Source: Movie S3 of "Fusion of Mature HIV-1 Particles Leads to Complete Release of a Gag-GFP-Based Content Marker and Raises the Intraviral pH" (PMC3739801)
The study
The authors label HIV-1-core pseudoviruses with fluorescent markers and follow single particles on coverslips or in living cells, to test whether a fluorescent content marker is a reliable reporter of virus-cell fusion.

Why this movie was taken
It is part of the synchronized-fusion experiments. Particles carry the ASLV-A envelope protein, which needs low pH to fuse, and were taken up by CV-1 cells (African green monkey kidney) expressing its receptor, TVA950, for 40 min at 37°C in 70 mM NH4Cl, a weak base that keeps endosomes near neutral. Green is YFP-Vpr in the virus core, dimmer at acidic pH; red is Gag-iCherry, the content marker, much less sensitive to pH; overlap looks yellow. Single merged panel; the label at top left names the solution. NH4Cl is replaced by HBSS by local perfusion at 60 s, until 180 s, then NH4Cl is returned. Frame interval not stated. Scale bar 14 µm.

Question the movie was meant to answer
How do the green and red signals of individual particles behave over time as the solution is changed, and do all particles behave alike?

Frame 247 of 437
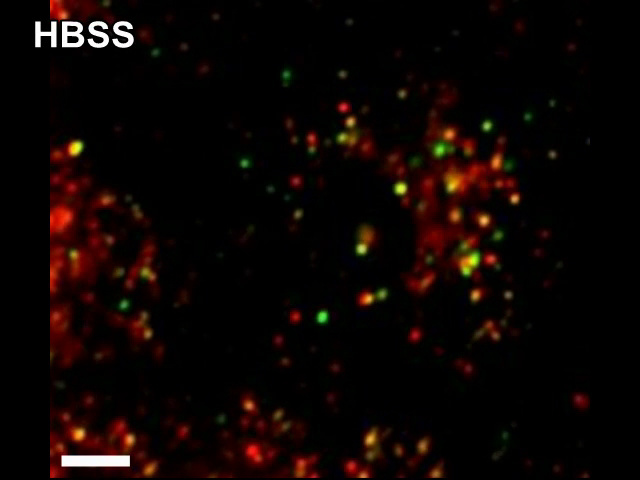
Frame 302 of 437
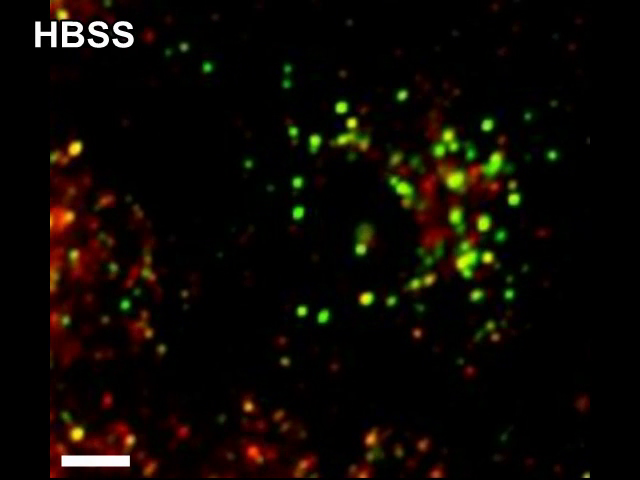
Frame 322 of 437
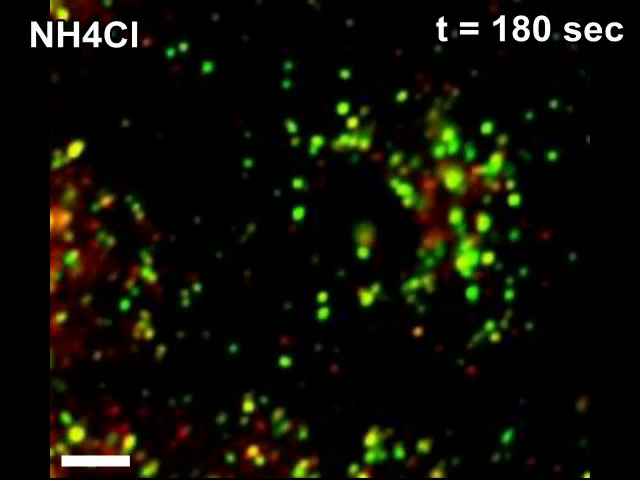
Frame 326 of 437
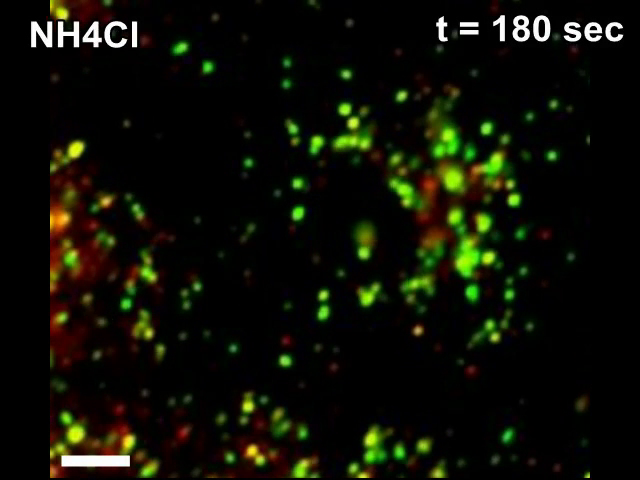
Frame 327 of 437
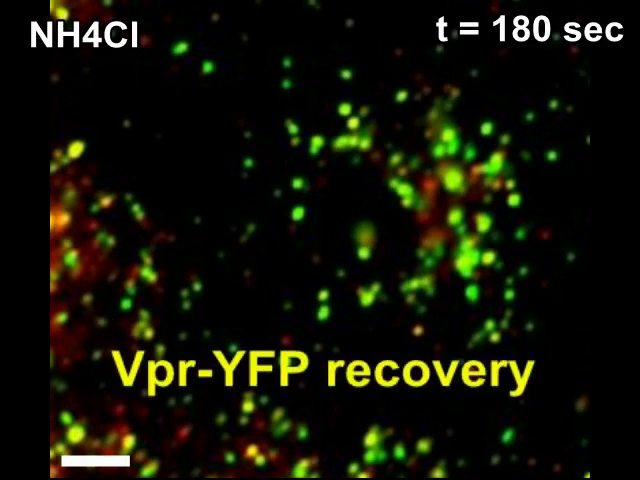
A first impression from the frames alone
Possible very late iCherry loss from a spot that first regained YFP-Vpr and kept its content marker. Seen: in HBSS this spot goes from iCherry-dominated (frame 212) to partly recovered, with YFP-Vpr returning on one side while the other side stays quenched (224-247). It then clearly shows both markers (262-311). After NH4Cl returns it looks much more YFP-dominated (322-376) than at the start, when it was one of the more iCherry-rich spots. My earlier note counted it as iCherry-retaining. Inference: its content may have left long after the first pore, through a pore that widened late, or the spot holds several virions fusing at different times. If real, scoring retention early would misclassify delayed release. YFP saturation, a departing neighbour and iCherry bleaching are competing explanations.

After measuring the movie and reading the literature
Paper's "delayed release" virus may be a cluster
One glowing spot that seemed to lose its virus contents late is the same spot the authors mark as a slowly opening pore; its pixels fit a few viruses packed together fusing in turn somewhat better, but this one blurred spot cannot prove it.

What could not be tested comes first: this compressed movie cannot count the virions in the spot or follow its pore, so the cause stays open.

The first reader saw a spot below the nucleus regain YFP, still carry iCherry, and later turn green. In 1 of 1 spot examined for this purpose the colour sequence is real. The suggested late timing is mostly not. YFP returns in steps at frames 217-224, 256-260 and, more modestly, 288-299. Raw iCherry falls with two of these three. When NH4Cl returns, green rises by about a third with no comparable new red step, so the striking greening is mainly YFP leaving acid quenching. By the end of HBSS the spot keeps about half of its bleaching-corrected, leakage-corrected red (0.53; 0.44-0.63 with other leakage values); some further loss afterwards is not excluded. The two red drops also appear when the nearby companion is included, so its departure does not explain them.

I favour a small cluster fusing in turn, at about even odds. The best evidence is spatial: in 4 of 4 frames sampled between 220 and 249, green sits almost wholly in the right lobe while red occupies both, although both colours shared both lobes earlier. Several results count against confidence. The spot is not unusually large, with 25 to 31 of 81 tracked spots matching it. The lobe fit becomes unstable after 256. The automatic detector missed the second red drop. A permissive detector flagged two-step green recovery in 30 of 39 fusing tracks, so stepwise recovery does not by itself mean a cluster.

A slowly widening pore or a flickering pore remain serious alternatives. The main green jump leads the second red drop by about 20 seconds, and the paper's flickering examples pause for 10-20 seconds. No delay repeats in the two movies that test it: S4 loses red with its green jump, S5 keeps most of its red. Timing lags across this movie were too noisy to help.

The event is already published. Figure 6B arrows this spot and its caption reports delayed iCherry release from slow pore dilation. The nearest other paper opened, PMC3024281, describes small, long-lived and flickering ASLV pores. What remains is a caution about one example. It does not challenge the paper's general conclusion that release normally coincides with YFP recovery. Raw channels and isolated virions would settle it.

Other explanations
1. One pore that widened slowly, delaying content release (the authors' reading): about 25%. For: the largest green jump (256-260) precedes the 288-299 red drop by about 10 images (about 20 s), and iCherry release can itself slightly raise YFP. Against: red already drops at the first green step; green is confined to one lobe at 220-249; leakage may hide red loss at 256-260.

2. Pore flicker with partial release, closure and reopening (paper's Fig. 7B,D, pauses 10-20 s): about 20%. For: the two-step shape, and stepwise recovery flagged in many tracks (30 of 39). Against: the one-lobe green, and the plateau lasts about 30 frames or more (about 20 s) with red still spread over both lobes.

3. Only YFP recovery, saturation, bleaching or a departing neighbour: about 5% for the whole event. It explains most of the colour change at 322-376, but not the HBSS red loss beyond the bleaching control or the drops in neighbour-inclusive windows.

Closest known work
PMC3739801 (source, opened): same spot and same claim of delayed release. Differs only in cause: slow pore dilation there, possible cluster here.

PMC3024281 (passages opened): ASLV envelope pseudoviruses in TVA cells; pores can stay small for minutes and flicker, and content release follows lipid mixing by about 1 min. It warns that resumed release could be a new pore on the same particle. It uses no YFP-Vpr re-neutralisation signal.

PMC4065388 (passages opened): ASLV fusion by endosome type; no match on stepwise or cluster fusion in the passages returned.

PMC4625717 and PMC9410554 (search openings only): Vpr leaving cores over minutes; pore dilation in Lassa fusion.

Left as new: only an untested caution about the cause of one published example.

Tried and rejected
Loss mainly after NH4Cl return: not supported; most measured loss precedes frame 318, though a smaller later loss is not excluded. Departing neighbour as the cause: rejected by neighbour-inclusive windows. Bleaching alone: rejected against the left cell. Size as proof of a cluster: withdrawn, because 25-31 of 81 spots are as large; the earlier comparison used a few selected spots. Lobe fit after frame 256: unstable, not used. Population lag: too noisy (within 2 images in 16 of 37, 5 or more late in 4, 5 or more early in 13, no red step in 2 of 39). Crosstalk from NH4Cl-return pixels varied from 0.13 to 0.79; the removal phase gave 0.27-0.37, medians 0.23-0.30, so 0.10, 0.24 and 0.35 were all tried. Many automatic tracks merged with neighbours. The S4 tracker lost the particle early and late, so only its fusion interval was used.

